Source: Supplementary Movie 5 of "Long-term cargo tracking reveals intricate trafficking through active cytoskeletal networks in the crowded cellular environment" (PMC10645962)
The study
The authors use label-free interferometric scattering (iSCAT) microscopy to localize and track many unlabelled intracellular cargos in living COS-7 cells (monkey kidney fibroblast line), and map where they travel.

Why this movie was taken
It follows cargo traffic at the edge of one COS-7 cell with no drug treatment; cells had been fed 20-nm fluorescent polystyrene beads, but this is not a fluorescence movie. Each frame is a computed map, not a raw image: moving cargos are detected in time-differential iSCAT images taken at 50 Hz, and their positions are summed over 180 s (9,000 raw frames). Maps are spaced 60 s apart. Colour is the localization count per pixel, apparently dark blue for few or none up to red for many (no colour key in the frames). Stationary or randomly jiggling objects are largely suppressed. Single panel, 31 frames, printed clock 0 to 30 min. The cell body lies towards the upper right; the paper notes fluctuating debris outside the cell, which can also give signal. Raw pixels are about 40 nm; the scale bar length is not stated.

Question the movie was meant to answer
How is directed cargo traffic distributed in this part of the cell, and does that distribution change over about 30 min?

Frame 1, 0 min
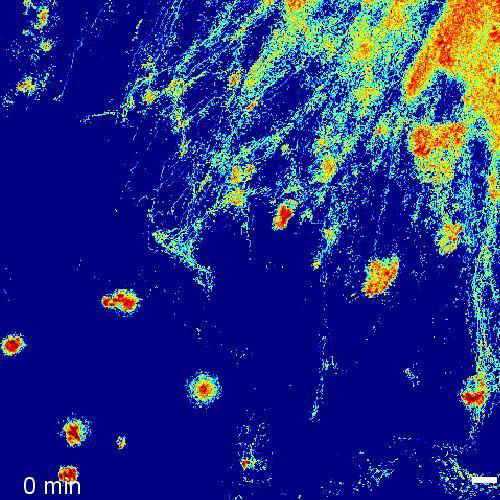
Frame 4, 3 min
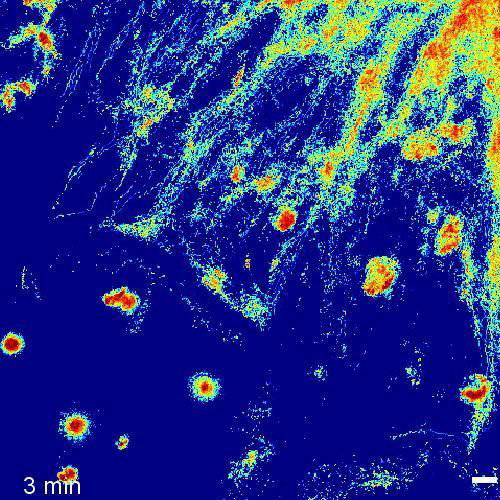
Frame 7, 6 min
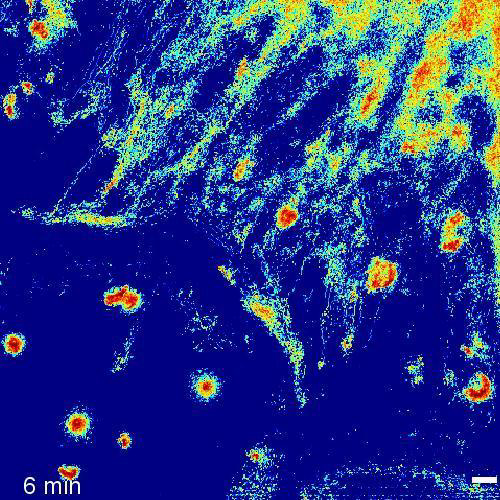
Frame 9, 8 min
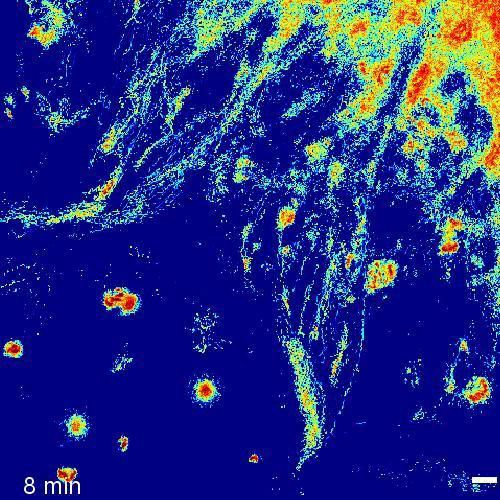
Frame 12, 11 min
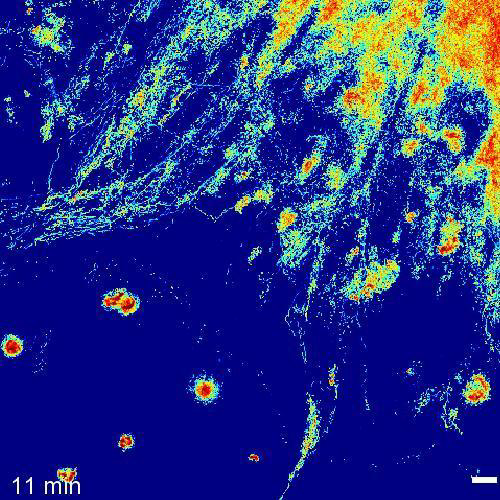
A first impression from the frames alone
The extension tip settles where an earlier, isolated track had ended. Seen: at 0-3 min one thin straight track runs far beyond the other cargo routes, ends at a definite point and then fades. From about 13 to 25 min the tapering extension ends within a short distance of that point. Its neck nearly empties, it refills and it becomes a wedge, yet the tip hardly shifts; it ends only slightly nearer the cell at 30 min. The outside debris spots stay registered, so stage drift does not explain this. Before settling, the signal overshoots through a fine strand that leaves the field at 9-11 min. Established: adhesions, retraction fibres and matrix left on the glass can guide renewed protrusion. Inference: a cargo-poor process or adhesion already marked this site, so the later extension may have re-entered an existing path. The notes call the tip anchored but do not link it to the 0-3 min track.

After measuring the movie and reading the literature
An early cargo track pointed to the corner
In one cell, a thin cargo track seen early on ended about one micrometre short of where later cargo traffic stopped, but the paper's raw images show cell membrane already covering that place at time zero, at a cell corner with a filopodium, so a return along an abandoned path is not needed to explain it.

The tests that would decide the cause cannot be run here: raw images from 3-7 min, adhesion and microtubule labels, and other cells with an edge in view. What follows concerns one track-tip pair in one cell.

The reader saw a lone thin track end near the place where a later wedge of traffic settled, and suggested that the cell re-entered an old path across empty ground.

The match is real but loose. The early end is at (311,419) px. The tip at 13-23 min averages (311,443), 0.95 um farther out; at 27-30 min it lies 0.4-0.7 um from the old end. Drift does not account for this. A rough geometric estimate gives 3-10% by chance, which favours some link, although the pair was picked after viewing. Against a general rule, two dimers in the same cell used nearly one route about 12-15 min apart, and their outer ends differ by about 2.2 um.

Two parts of the description fail. The track did not persist for three minutes: 102 of 107 pixels in its lower part in map 0 recur in map 2, which shares only seconds 120-180, and map 3 has almost none. And the area was empty only of detected cargo. The authors' boundary in Fig. 2d runs outside the track, and the raw image at 0 s shows lamella there (registration). Fig. 1c, apparently of a like time, shows a dark shaft and an arrowed filopodium at that corner. At 1600 s the filopodium root lies about 0.8 um beyond the cargo tip, and its shaft lies along the 9-11 min strand. By eye the corner margin is then nearer the cell than at the start, so no net re-advance is seen; a brief withdrawal and return is not excluded.

The best account (about 75%) is shared anatomy: a persisting corner with a filopodium received a sparse run early and a dense packet later (packet 3). That is inference. The nearest dark strand in the raw image is 0.2-0.3 um to one side of the track, and neither end reaches the filopodium root. Coincidence remains possible (about 18%).

The source paper already reports that packets converge on a growing filopodium. Labelled carriers elsewhere reuse microtubule tracks to fixed peripheral sites. What is left as new is one sparse run ending about 1 um from a later stopping place. Movies 6 and 7 cannot test it. It scores low.

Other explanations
A. Re-entry of an abandoned process or adhesion footprint (the reader's reading), about 5%. For: ends about 1 um apart, 3-10% by chance. Against: membrane covers the site at 0 s, boundary outside it in both early windows; by eye the corner margin is nearer the cell at 1600 s (y about 458) than at 0 s (at least 467-487), so no net re-advance. A brief withdrawal and return between those times is not excluded.
B. A lasting adhesion or actin bundle at the filopodium root captures tracks early and late. A sub-form of the best explanation, about 10%. For: labelled carriers do reuse tracks to adhesions. Against: nothing here is labelled; second route's ends differ by about 2.2 um.
C. Coincidence of two unrelated ends, about 18%. For: one pair, picked post hoc; the second pair fails at its ends. Against: 3-10% geometric estimate, rough.
D. Drift or map overlap makes the match, about 2%. Drift is too small and of no lasting trend to set a 24 px offset; overlap explains the early track's apparent persistence but not the later tip.

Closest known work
Nearest: PMC10645962 (source, opened): same cell; packets converge on a filopodium site. Left as new: only that one sparse early run ended about 1 um from the later stopping place.
PMC6605799 (opened in passages): carriers reuse the same microtubule tracks to secretion hotspots near focal adhesions. Same: repeated delivery to a fixed site. Differs: HeLa, labelled cargo and adhesions.
PMC8963884 (opened in passages): trafficking redirects to protrusions with a 20 min lag. Differs: whole-cell scale, RPE1.
PMC8257581 (opened in passages): cells' footprints steer their later path. This is the reader's idea; here the ground was never shown to be left.
PMC6070338 (not opened): carriers to focal adhesions.

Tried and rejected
Exact colour inversion (jet lookup fitted poorly); a signal mask was used. First tip finder wandered into outside debris, replaced. Fig. 1c as coordinate frame: 10-20 px off by my reading, so used only qualitatively. Exact match of early track and raw dark strand: 5-7 px apart, dropped as proof. Lone track as one of the paper's dimers: none of eight lies there. Movies 6 and 7 as replicates: no cell edge. Searches for filopodium-guided microtubules gave no closer match.

